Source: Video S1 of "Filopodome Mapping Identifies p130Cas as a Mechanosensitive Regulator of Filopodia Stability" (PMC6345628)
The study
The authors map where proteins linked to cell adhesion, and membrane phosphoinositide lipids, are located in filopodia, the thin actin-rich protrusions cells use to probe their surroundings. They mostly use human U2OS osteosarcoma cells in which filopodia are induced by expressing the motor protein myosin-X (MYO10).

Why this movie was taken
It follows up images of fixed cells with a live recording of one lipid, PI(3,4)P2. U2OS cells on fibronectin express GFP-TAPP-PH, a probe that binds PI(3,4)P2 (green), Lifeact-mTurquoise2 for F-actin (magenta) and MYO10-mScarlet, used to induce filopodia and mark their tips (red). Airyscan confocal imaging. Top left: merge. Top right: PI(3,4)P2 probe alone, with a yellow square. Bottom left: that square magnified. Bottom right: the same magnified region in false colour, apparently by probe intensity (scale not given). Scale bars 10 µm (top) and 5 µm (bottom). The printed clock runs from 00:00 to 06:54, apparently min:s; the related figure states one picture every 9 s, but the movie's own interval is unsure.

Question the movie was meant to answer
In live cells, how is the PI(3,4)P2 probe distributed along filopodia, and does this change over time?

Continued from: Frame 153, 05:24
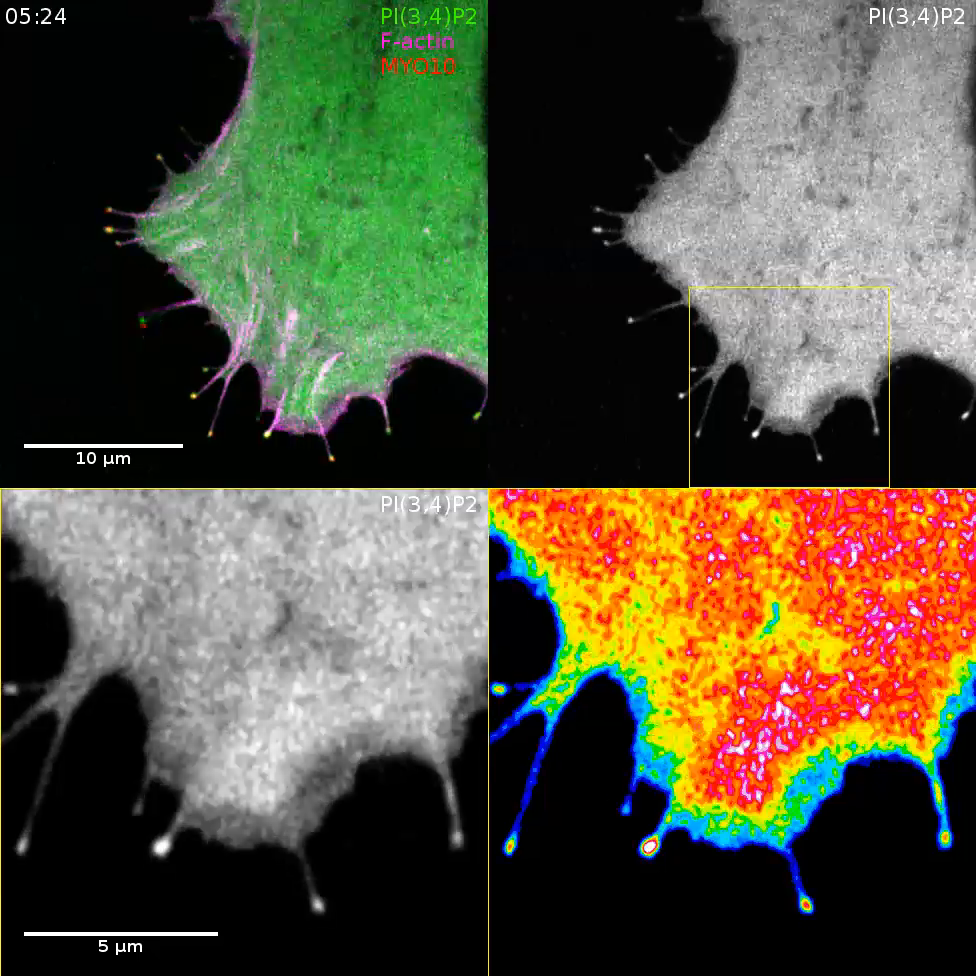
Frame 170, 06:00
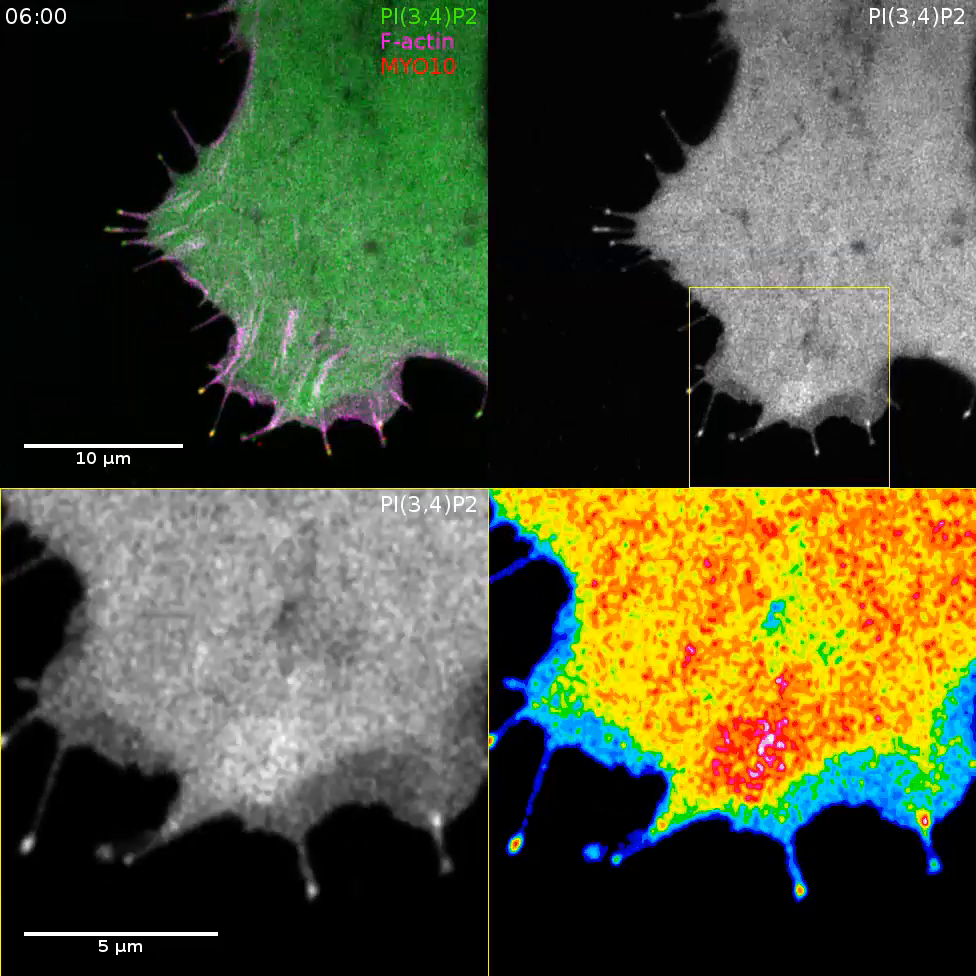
The lipid signal now turns over locally at individual tips. The brightest tip, left of the magnified lobe, is still strong at 05:33 but fades over the next 27 s while drawing back about 0.6 µm. The rightmost tip brightens sharply by 05:42, as the cell body dims. A global change in signal or focus therefore cannot explain both; local lipid turnover probably contributes. By 06:00 faint tips lie about 1 µm beyond both old sites, with weakened patches left near the sheet edge. On the right the filopodium probably regrew past its patch, probe-poor at first. On the left, a neighbouring spike present from 05:33 lengthens under the old patch and supplies one of the outer tips, so that patch and tip probably belong to different filopodia.

Thin, actin-rich sheets advance too, filling the left notch mainly by 05:42, then the right notch by 06:00. A small weak-tipped filopodium in the left notch swings against the brightest tip at 05:33, then disappears, merged or engulfed. The pointed lobe pulls back almost 1 µm, uncovering filopodial bases. The long left-flank filopodium swings about 2 µm toward that lobe by 05:42 and folds against the cell edge, its spots then lost. A separate short neighbour, already present, lengthens with little probe.

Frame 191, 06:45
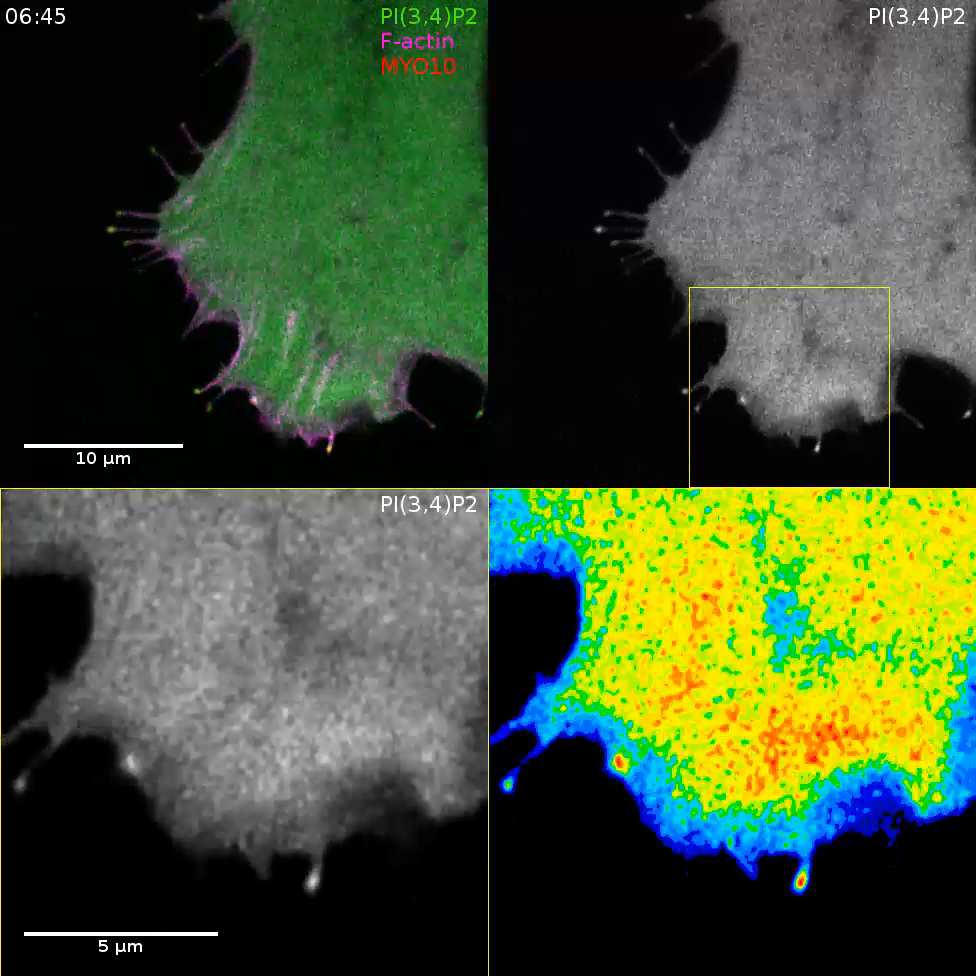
PI(3,4)P2 enrichment survives when one filopodium collapses but is lost when two others do. Left of the magnified lobe, a faint tip becomes strongly enriched by 06:09 while the cell body dims slightly, so the gain is local: lipid turnover, converging tips or return to focus. This filopodium then swings about 2 µm sideways as the sheet advances, and its still-enriched tip ends against the cell edge, apparently being engulfed.

Its left neighbour holds still until 06:27, then retracts about 1.6 µm while its probe fades. The rightmost regrown tip had lengthened further and become enriched by 06:09, supporting enrichment after growth; it fades by 06:36 and disappears by 06:45. The actin-rich sheet beside it also dims and blurs, perhaps thinning or lifting. The filopodium at the front of the lobe, one of those that emerged as the sheet collapsed earlier, stays nearly in place; its probe dips at 06:18 but ends strongly enriched, so global dimming cannot explain these losses.

The pointed lobe retreats roughly 0.8 µm, uncovering filopodia whose enriched tips barely move, as anchorage would predict.

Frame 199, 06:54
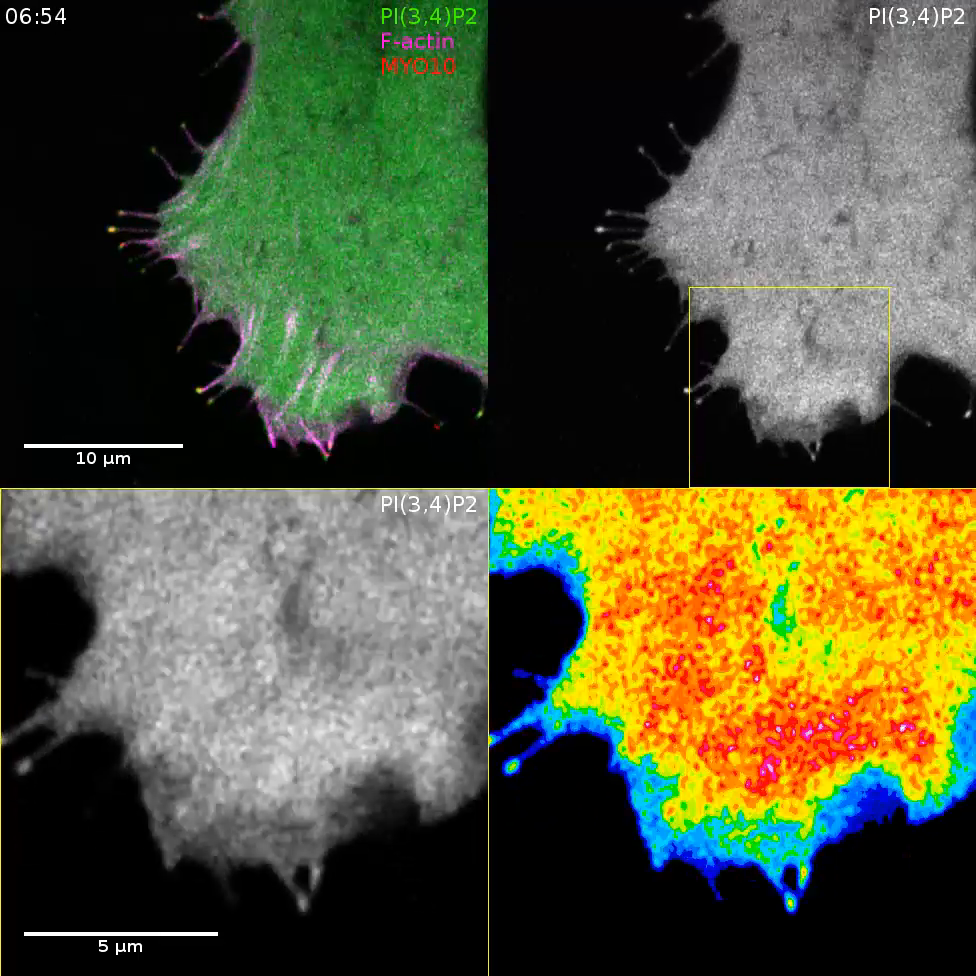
The cell renews protrusion along the magnified lobe, and two filopodia there appear to converge, with PI(3,4)P2 probe now split between two sites. In the last 9 s, a short, probe-poor spike beside the lobe-front filopodium is replaced by a slanting shaft that meets it. The shared tip lies about 0.7 µm ahead of the old one, whose patch remains on the original shaft. Patch and tip are now about equally bright, each clearly above the shafts but below the cell body, so the strong single enrichment of 06:45 is gone. The loop shows directly that an oblique neighbour can leave a lipid patch apparently behind a tip without regrowth.

On the lobe's left corner, actin-rich membrane pushes out about 1 µm. The enriched spot at the edge just above it vanishes although the cell body brightens, consistent with engulfment and dispersal or lipid turnover.

Actin bundles also sharpen abruptly, so returning focus probably explains much of the body's brightening and some of the earlier blur. The lost rightmost tip does not reappear, which supports genuine retraction. The pointed lobe's tips barely move, still enriched.

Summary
This U2OS cell explores fibronectin with MYO10-tipped actin filopodia while thin, actin-rich sheets advance and retreat between them. At 00:00, PI(3,4)P2 probe is low along shafts and concentrated at many tips. Until about 02:42, sheets fill the notches and shorten filopodia from their bases, while the steadiest enriched tip, on the right of the magnified region, stays in place. Thicker cytoplasm then probably follows the sheets. Between 02:42 and 03:00 an enriched tip appears to sweep about 2.5 µm along the cell edge. By 03:54, weak-tipped filopodia are extending while several enriched ones hold or retreat; retreating sheets elsewhere uncover filopodial bases. At 04:30 an enriched site apparently gives rise to regrowth. By 04:57 a faint tip lies about 1.7 µm past the steadiest site, after two neighbours had swung alongside it. From 05:33 to 06:45, tips gain and lose probe independently, and some filopodia retract, fold against the edge or are engulfed. At 06:54, two shafts converge, with moderate probe at both the shared tip and the old site. Filopodial length thus reflects tip growth, retraction, sideways swinging and the moving cell edge together.

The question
The PI(3,4)P2 probe is concentrated at many filopodial tips, often with MYO10, while shafts stay dim (00:00, 02:42, 03:54). This pattern persists, but individual tips differ and change: strong tips measure about 1.3 to 1.6 times the cell body, and the right-hand one stays so beyond four minutes, whereas by 06:00 faint tips extend beyond weakened patches. Some fading tips retract, yet others retract still enriched or even gain probe as they do (04:39 to 05:24), and weakly enriched filopodia can extend. The movie answers the distribution clearly for this cell, and the time course only partly. Opposite changes in neighbouring tips exclude a purely global cause, but without a membrane reference, focus, tip volume and converging filopodia remain possible, and the brightest tips are clipped by the display. It cannot show whether PI(3,4)P2 stabilises filopodia.

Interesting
1. Probe patches remain on or near shafts when tips appear further out (04:30, 04:57, 06:00). The lipid might belong to an adhesion site rather than travel with the motor; in other work MYO10 filopodia relaunch, in a new direction, from stalled tips holding integrin and vinculin [PMC5651867]. Confidence is low: 04:30 and the right-hand tip at 06:00 fit regrowth, but neighbours visibly converge before 04:57, on the left by 06:00 and at 06:54. Faster three-dimensional imaging with membrane, MYO10 and talin markers would test it.

2. New tips often begin probe-poor, and one brightened after lengthening (06:09). PI(3,4)P2 may accumulate as a tip matures or adheres, rather than drive extension. Confidence is low to moderate; counterexamples and focus changes exist, including one tip that lost and regained its signal within 18 s (00:54 to 01:12). Many tips could be tracked against a membrane reference, then the lipid acutely depleted by recruiting a 4-phosphatase.

3. Sheets advance around filopodia, and some enriched tips disappear at the advancing edge. Filopodia may guide protrusion and their lipid may then disperse or be converted. Confidence is high for sheet advance, low for lipid fate. Arp2/3 inhibition would test the sheet's role; photobleaching of engulfed tips would measure probe exchange, with a PI(3,4,5)P3 probe reporting precursor levels.

